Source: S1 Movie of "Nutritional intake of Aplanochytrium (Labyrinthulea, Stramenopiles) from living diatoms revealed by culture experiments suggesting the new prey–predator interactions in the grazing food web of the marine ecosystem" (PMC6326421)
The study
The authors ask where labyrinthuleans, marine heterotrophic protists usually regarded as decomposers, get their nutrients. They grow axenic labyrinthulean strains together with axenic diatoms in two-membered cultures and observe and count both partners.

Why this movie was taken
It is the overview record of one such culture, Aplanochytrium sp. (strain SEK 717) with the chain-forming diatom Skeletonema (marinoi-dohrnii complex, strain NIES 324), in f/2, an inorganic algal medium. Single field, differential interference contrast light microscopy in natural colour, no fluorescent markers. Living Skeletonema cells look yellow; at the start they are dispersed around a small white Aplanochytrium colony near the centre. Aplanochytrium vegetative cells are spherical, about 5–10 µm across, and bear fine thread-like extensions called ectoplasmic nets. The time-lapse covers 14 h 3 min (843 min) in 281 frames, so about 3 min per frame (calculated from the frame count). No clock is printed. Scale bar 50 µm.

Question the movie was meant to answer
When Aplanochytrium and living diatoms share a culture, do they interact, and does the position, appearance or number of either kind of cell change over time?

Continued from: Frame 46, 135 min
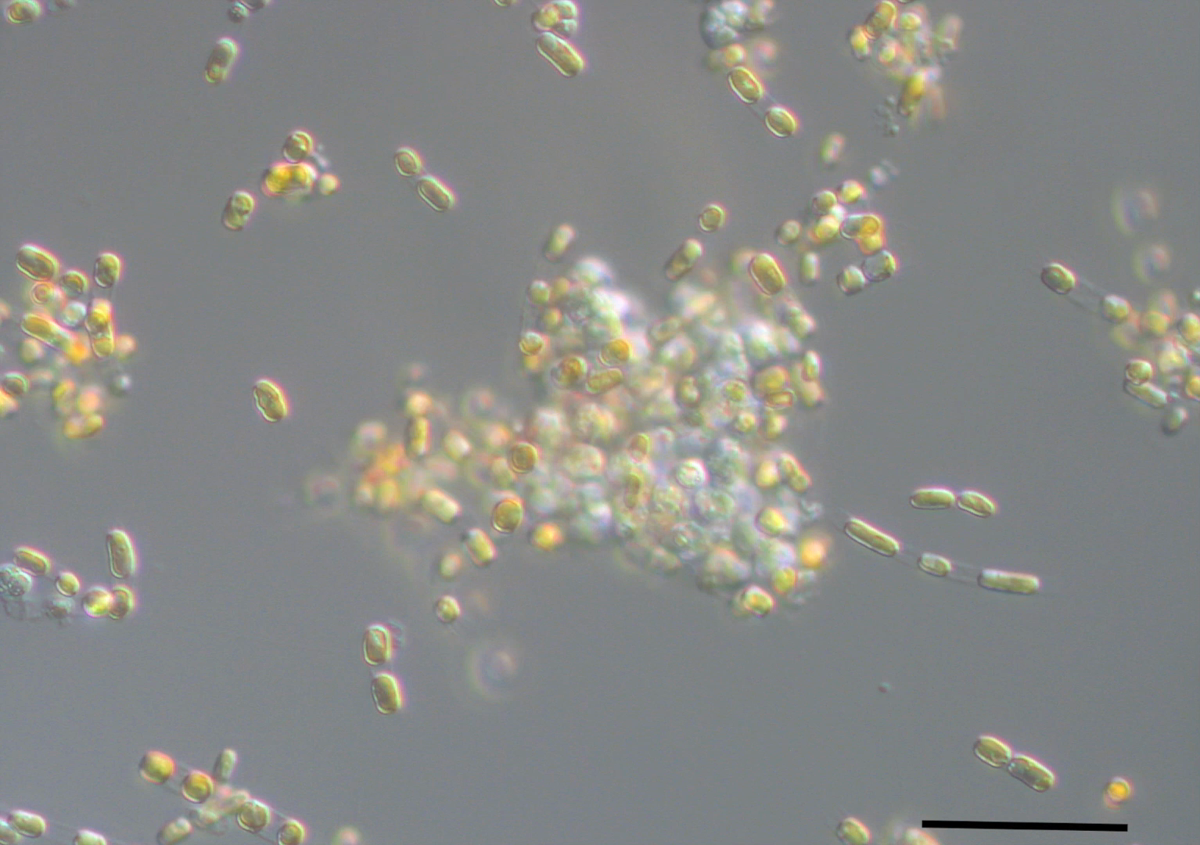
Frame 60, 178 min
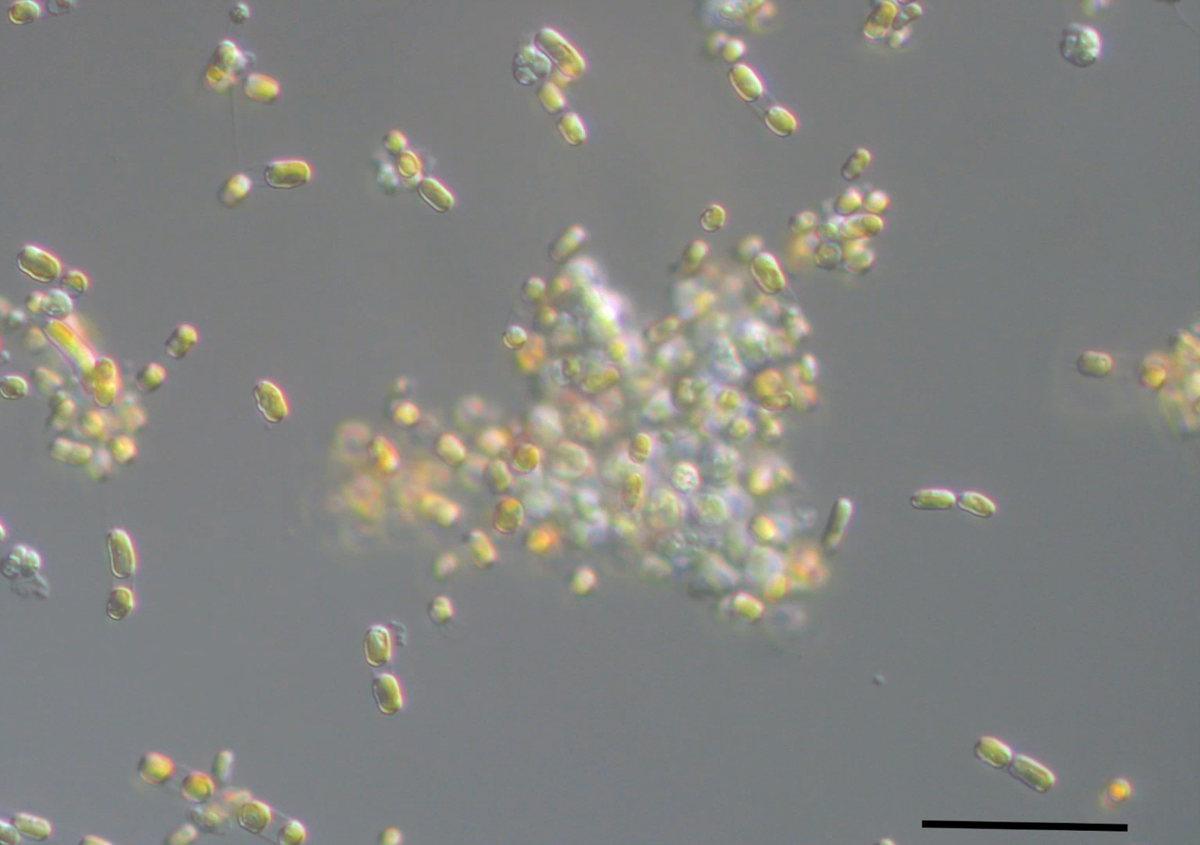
The satellite *Aplanochytrium* groups are now more active than the main colony, and they behave as mobile foragers. At upper left, what appears to be one pale group with a couple of diatoms shuttles more than 20 µm between two *Skeletonema* sites, reversing several times and ending beside a pair that barely moves. This strengthens the earlier case for active movement over flow. Another pale group crosses about 25 µm between 157 and 163 min to a lone diatom and stays; diatoms lie strung beneath it by 178 min. A compact body about 10 µm across, lobed as if made of three or four pressed cells, roams the upper right without prey. At 169 min a single straight thread runs from it, so *Aplanochytrium* can probably travel on its own nets, although whether this is one dividing cell or a few sisters is unclear.

A fine straight thread, probably a net bundle, also links diatoms at upper left, so nets operate away from the colony.

The colony itself changes little, except that its right-hand chain, nearly still from 135 to 151 min, pivots downward and defocuses; its outer cells vanish at the margin by 172 min while the inner one remains upright there. Captured cells mostly keep their pigment; digestion remains unproven.

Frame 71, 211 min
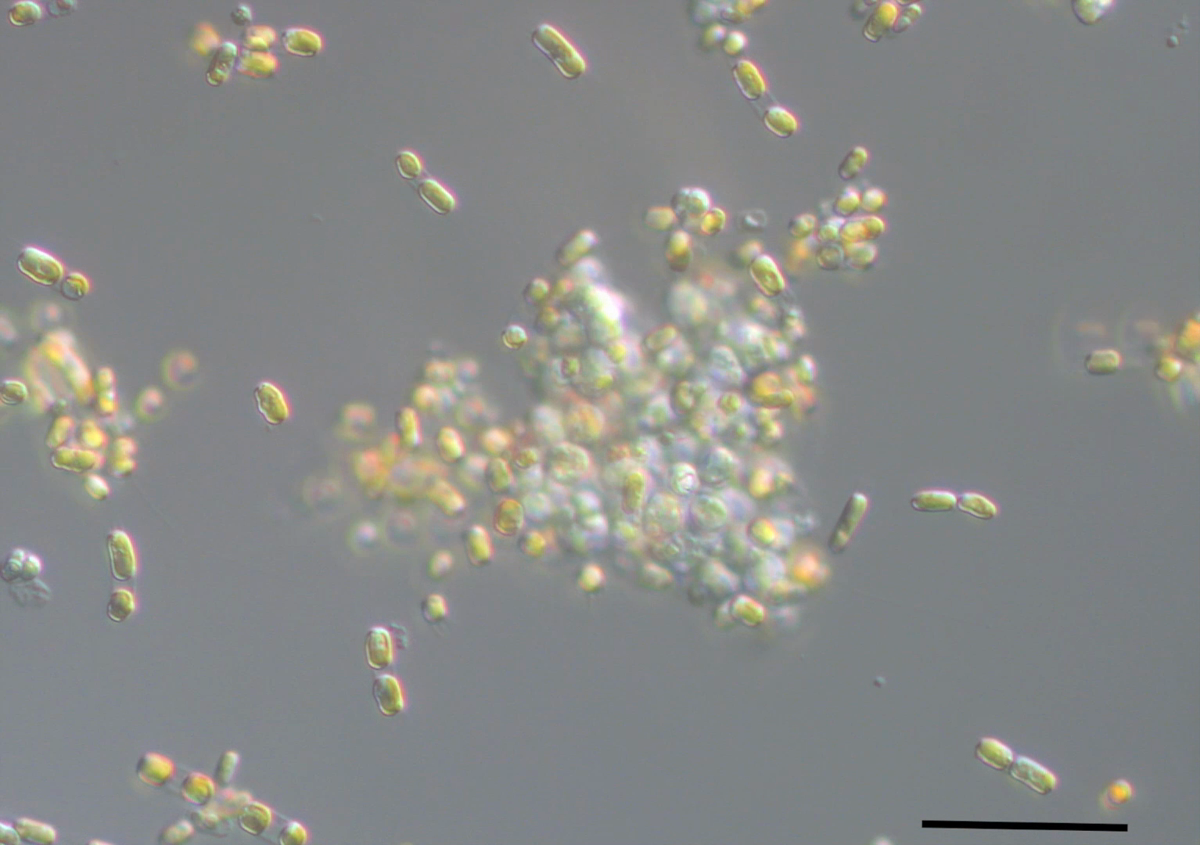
The satellite *Aplanochytrium* groups are now bringing prey home. A granular pale body above the colony leaves the large diatom it had settled beside but carries off the two smaller cells beneath it, covering about 50 µm in 12 min to reach the colony's top by 190 min. The shuttling group at upper left also leaves its *Skeletonema* pair behind. What is probably the same group appears at the colony's left shoulder at 184 min and has joined it by 190. Firm adhesion to the glass could explain why some diatoms stay put.

At upper left, the thread seen earlier works in both directions. Between 178 and 181 min the group at its upper end moves about 15 µm down to the linked pair, then group and pair travel back together, one cell of the pair covering about 30 µm by 190 min. The thread is no longer visible by then. It may therefore be a route along which predators reach prey as well as a line that hauls, so the prey's movement alone does not prove contraction.

At the left edge, captured diatoms blur after 193 min while an adjacent pair stays sharp, so the clump is probably lifting them off the glass. Captured cells remain pigmented; feeding is still unproven.

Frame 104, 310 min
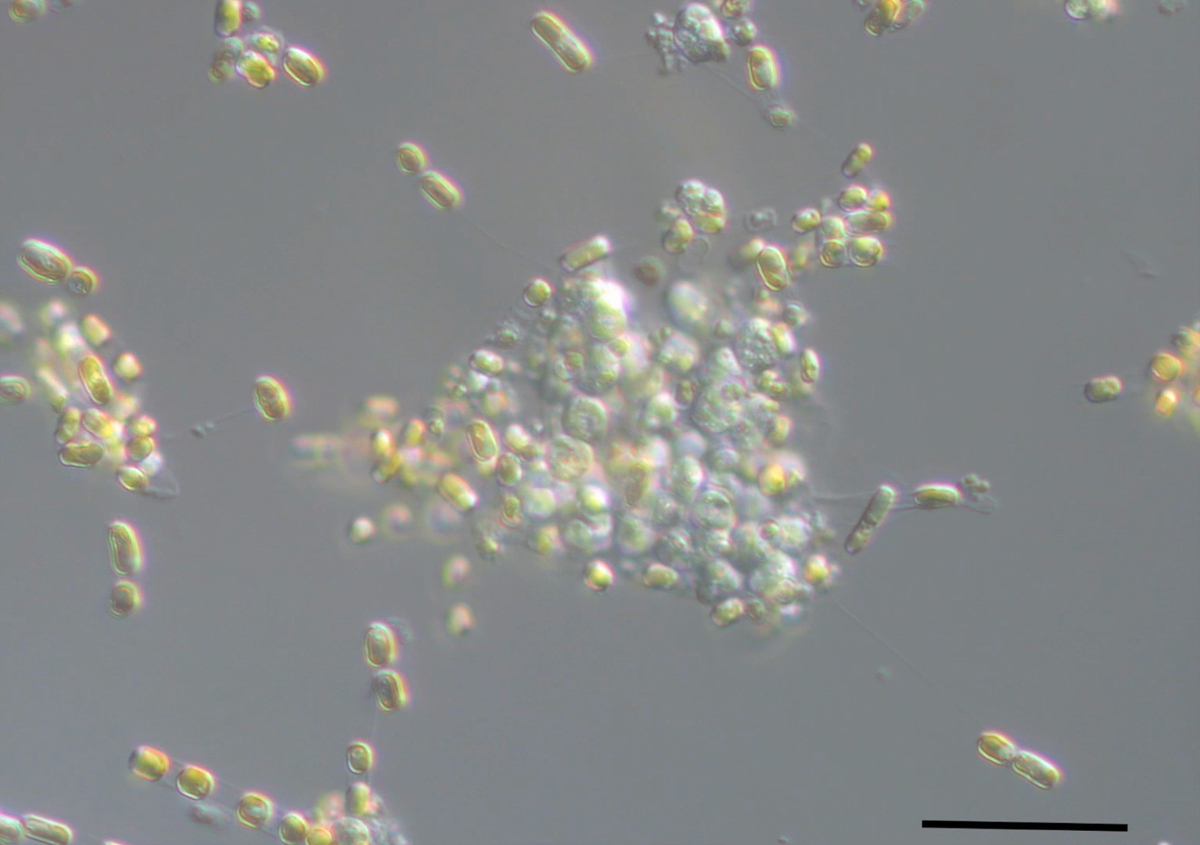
The *Aplanochytrium* groups are now probably feeding, and the first *Skeletonema* to lose their contents are captives at the colony's left margin. One is yellow at 220 min and shrunken by 238, a second is emptied between 262 and 268, and others follow by 286. Distant prey come next: at the top, the lower cell of a pair lying on a fine thread is yellow at 283 min and shrunken by 289, while its partner stays yellow. In the long-tethered pair on the right, the outer cell is yellow at 295 and by 301 is a transparent wall with a few small granular bodies beside it; the inner cell is still yellow at 310. Loss within a few minutes, next to cells that keep their pigment, cannot be lighting or focus. It fits nets emptying a cell, though lysis remains possible, and uptake is not seen.

Threads now run from the colony to the right-hand pair, the lower-right pair and apparently the upper-left pair, so the right-hand attachment I thought released persisted or was rebuilt. These distant prey hardly move, suggesting that nets reach diatoms they cannot haul.

Large granular and lobed pale cells, up to about 12 µm, are more evident, with small bodies beside one at the top. They may be growing or dividing on diatom carbon, but sharper focus exaggerates this and division is not resolved.

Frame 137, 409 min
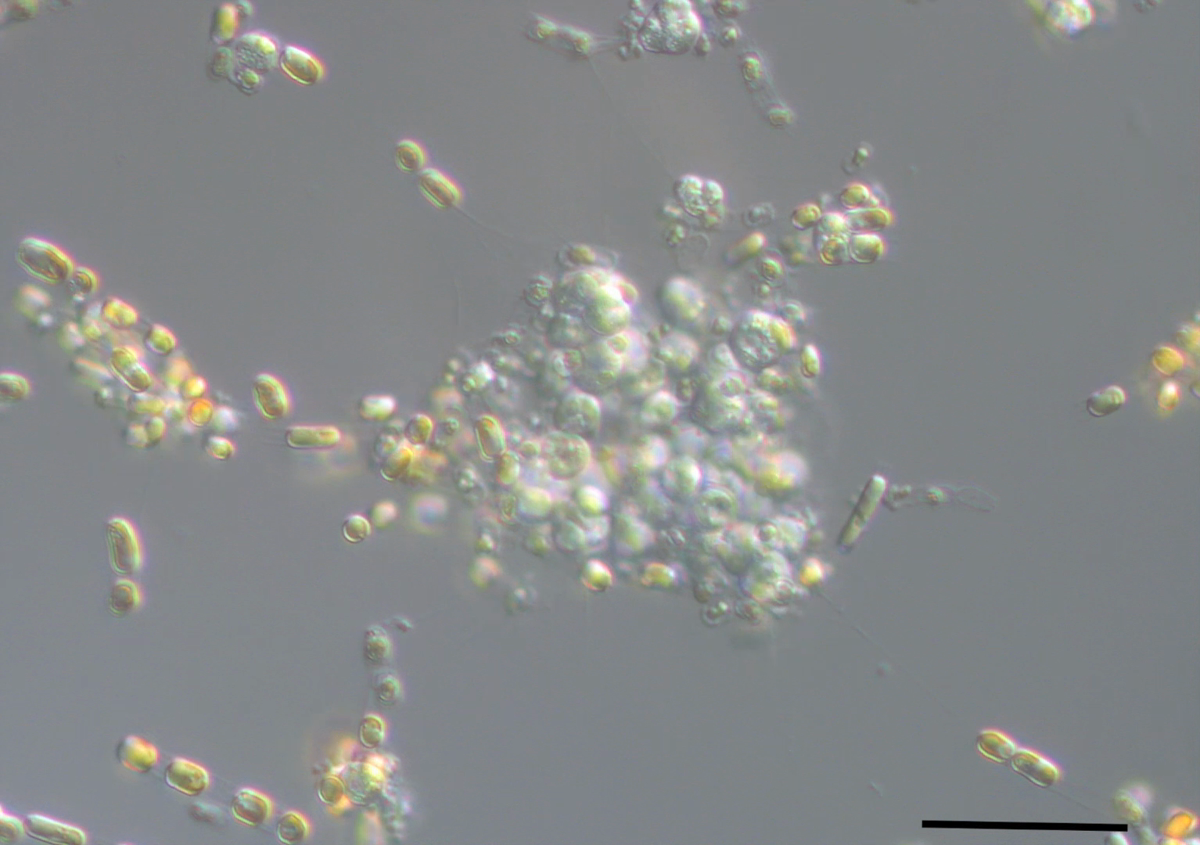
Net-contacted *Skeletonema* cells are now being emptied one at a time, which makes feeding the best reading of the scene. The inner cell of the right-hand pair is yellow at 310 min and collapsed at 313, following its partner by about a quarter of an hour. In the pair below the colony, the lower cell goes between 313 and 316 min, while its partner stays yellow to 397 and has collapsed by 403. At the top, a long diatom with a thread to the pale group keeps its pigment to 391, then shrinks to two small remnants by 397. The pair beside it leaves transparent outlines, probably silica walls whose contents have gone. Each isolated cell shrinks within about 3 to 6 min, yet neighbours in the same chain can differ by more than an hour. That abrupt, staggered pattern, with unattached-looking diatoms still yellow, argues against general senescence, though uptake itself is unseen.

Traction or crawling continues. The left-edge clump's leading end moves about 20 µm toward a diatom that stays still, with a thread spanning the gap early on. Another group entering at lower right is linked by a thread to the still-pigmented pair there by 409.

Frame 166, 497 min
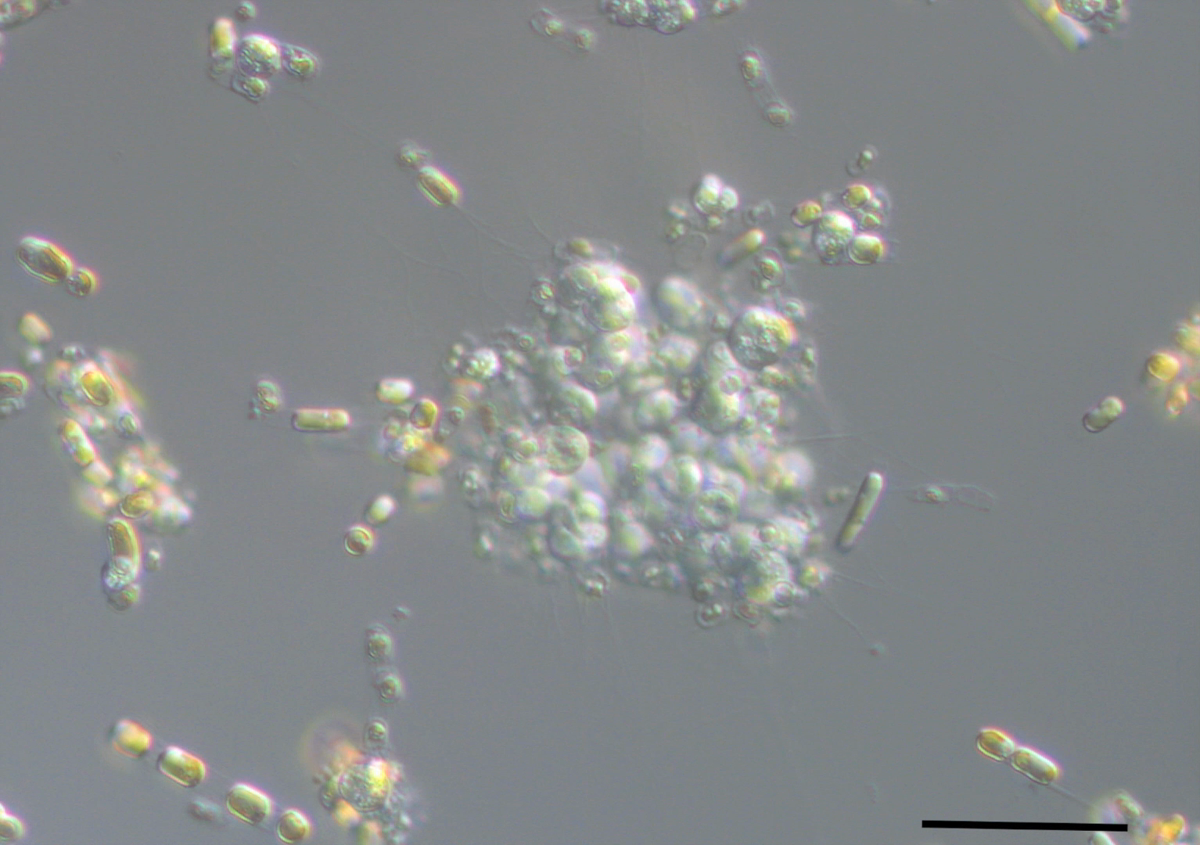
*Aplanochytrium* is feeding both through distant threads and by travelling to prey, then moving on. The left-edge clump draws back at first, then between 443 and 446 min its pale tip reaches the lone *Skeletonema*; that diatom is still yellow at 446 and shrunken by 449. The clump stays until about 488, then by 497 has swung away to another pair, leaving the remnant in place.

A granular pale sphere, probably one *Aplanochytrium* cell, gets to that pair first. It appears in open ground at 467 min, lies against the lower diatom at 470, and the diatom has collapsed by 473. The clump follows about 25 min later, perhaps along a net the sphere laid, though no link is visible. In both cases killing follows close contact within minutes.

At upper left, the upper cell of the threaded pair collapses between 455 and 458, after a fine thread from the pale group beyond it has become visible; its partner, tethered to the colony, stays yellow. A diatom touching that pale group empties between 488 and 497.

Several yellow cells along the main colony's lower margin are gone, so captured prey are probably being digested too, although burial could hide some. Fine threads now fan out more widely from the colony, and the unvisited four-cell chain remains yellow.

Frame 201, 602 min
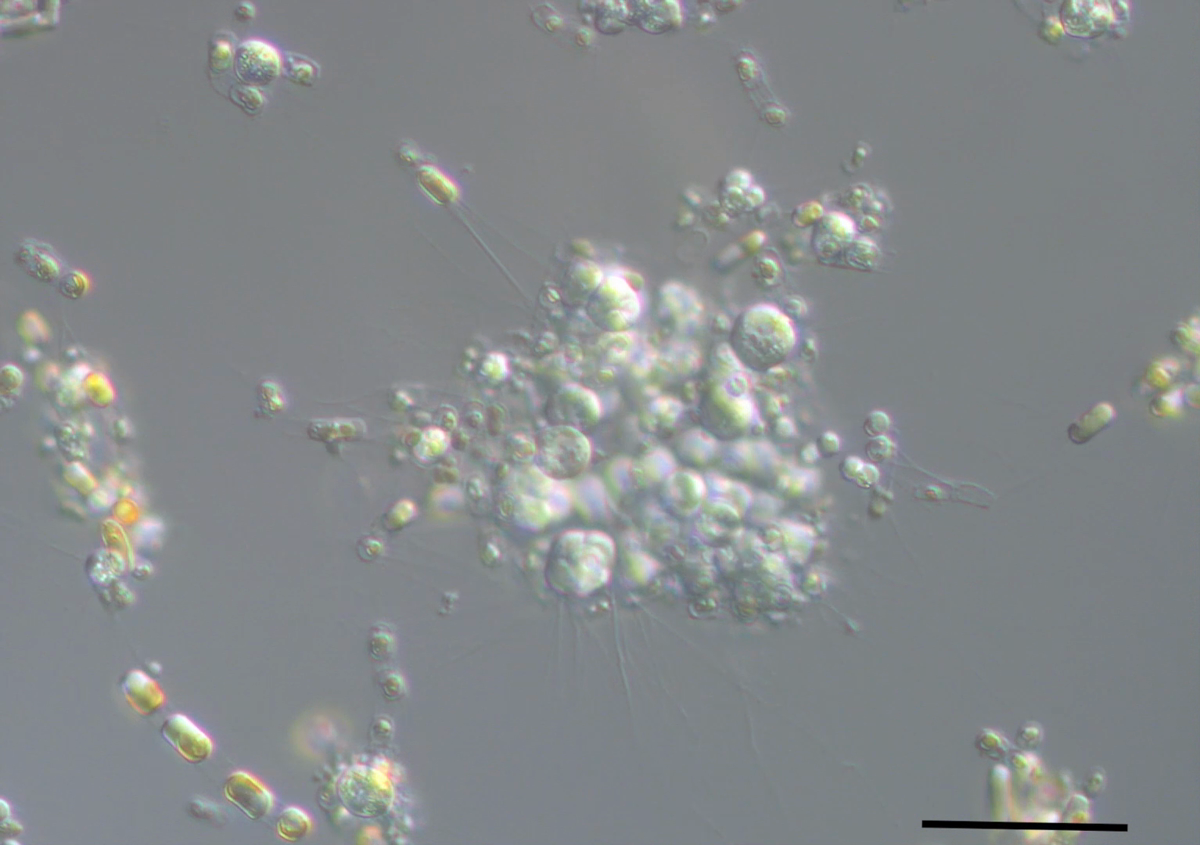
*Aplanochytrium* is now emptying *Skeletonema* across most of its net-covered territory, so feeding no longer depends on hauling prey inward. The diatoms fail one by one: at far left, the large cell is yellow at 563 min and shrunken by 566 while its partner stays pigmented; beside the colony, the lower cell of a pair collapses by 584, and a nearby rod between 599 and 602. Such staggered loss fits local attack better than culture-wide senescence. Yet the upper-left diatom on the thickest thread stays yellow, although that thread thickens visibly after 590, so contact alone does not trigger collapse at once.

At lower right, the cell nearer the mobile group empties between 500 and 503 while still joined to it only by a thread; the group arrives by 527 and the second cell goes by 554. Here the net apparently fed before its owner came. On the right flank, the last rod empties between 548 and 551, and small *Aplanochytrium* spheres then file out from the colony until four or five sit beside its remains by 602.

The four-cell chain is no longer ignored: after 584 its upper end swings several micrometres toward the left-hand clump, still yellow.

A body about 17 µm across at the colony's base is divided by clear clefts into a few lobes, so it is probably cleaving *Aplanochytrium*, though its parts stay together.

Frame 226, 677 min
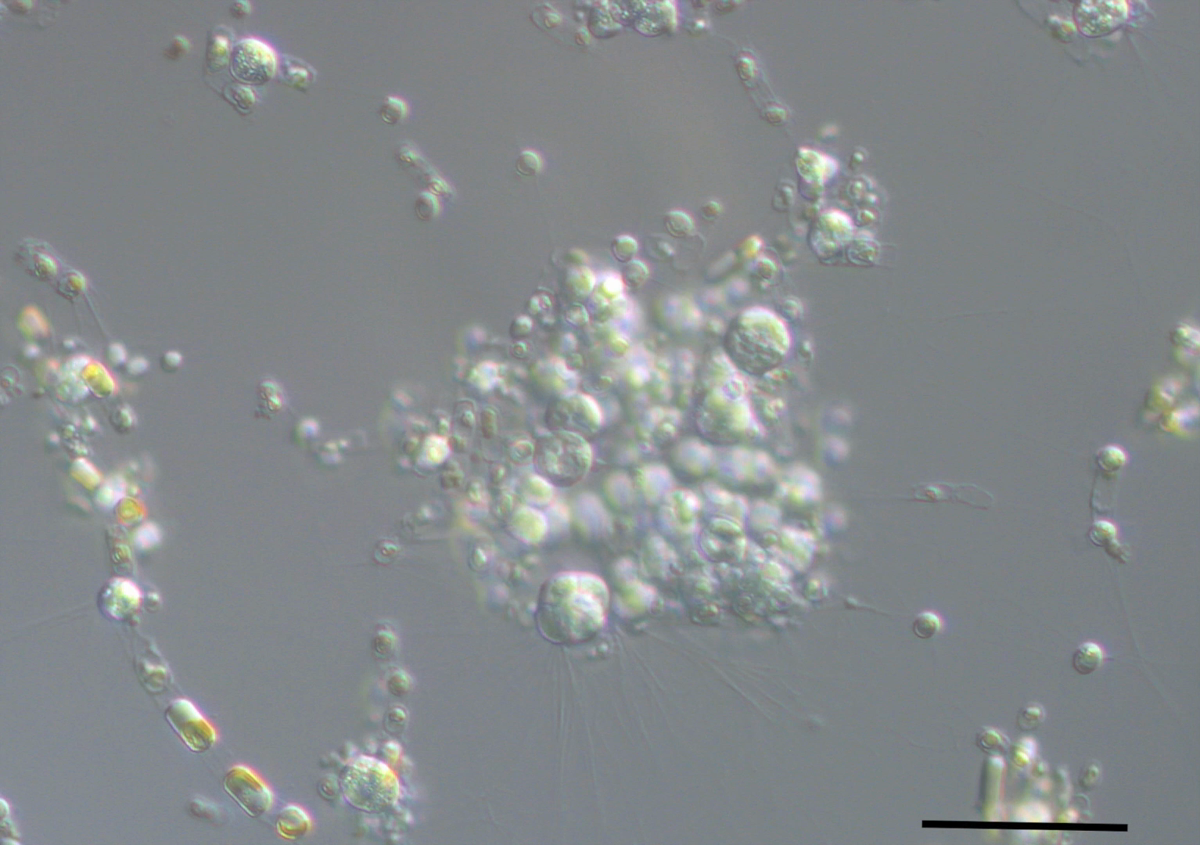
*Aplanochytrium* is now spreading outward from its colony as small, separate spheres, about 6 µm across. A cluster of them appears at the colony's upper-left shoulder at 608 min, climbs along the thick thread by 617, fans out by 626, and scatters until some lie beside the left-hand clump at 677. They are probably freshly divided daughters that crawl on nets, as in other aplanochytrids, but no parent is seen splitting, and the lobed body at the colony's base stays together.

The right-flank spheres also crawl away. One, linked by a thread to the pigmented rod farther right since about 629, touches it at 656; the rod stays pigmented to 671, and by 674 only a transparent wall remains, soon with a sphere at each end.

The diatom on the thick thread empties between 608 and 611, before any sphere reaches it, so its earlier survival was delay rather than resistance. In related labyrinthulomycetes, nets thicken after touching food and take part in digestion and uptake [PMC12221091], which would fit this order. The top cell of the four-cell chain collapses between 617 and 620, after the clump's thread has reached it, yet its three neighbours stay yellow: prey linked by silica are still emptied individually.

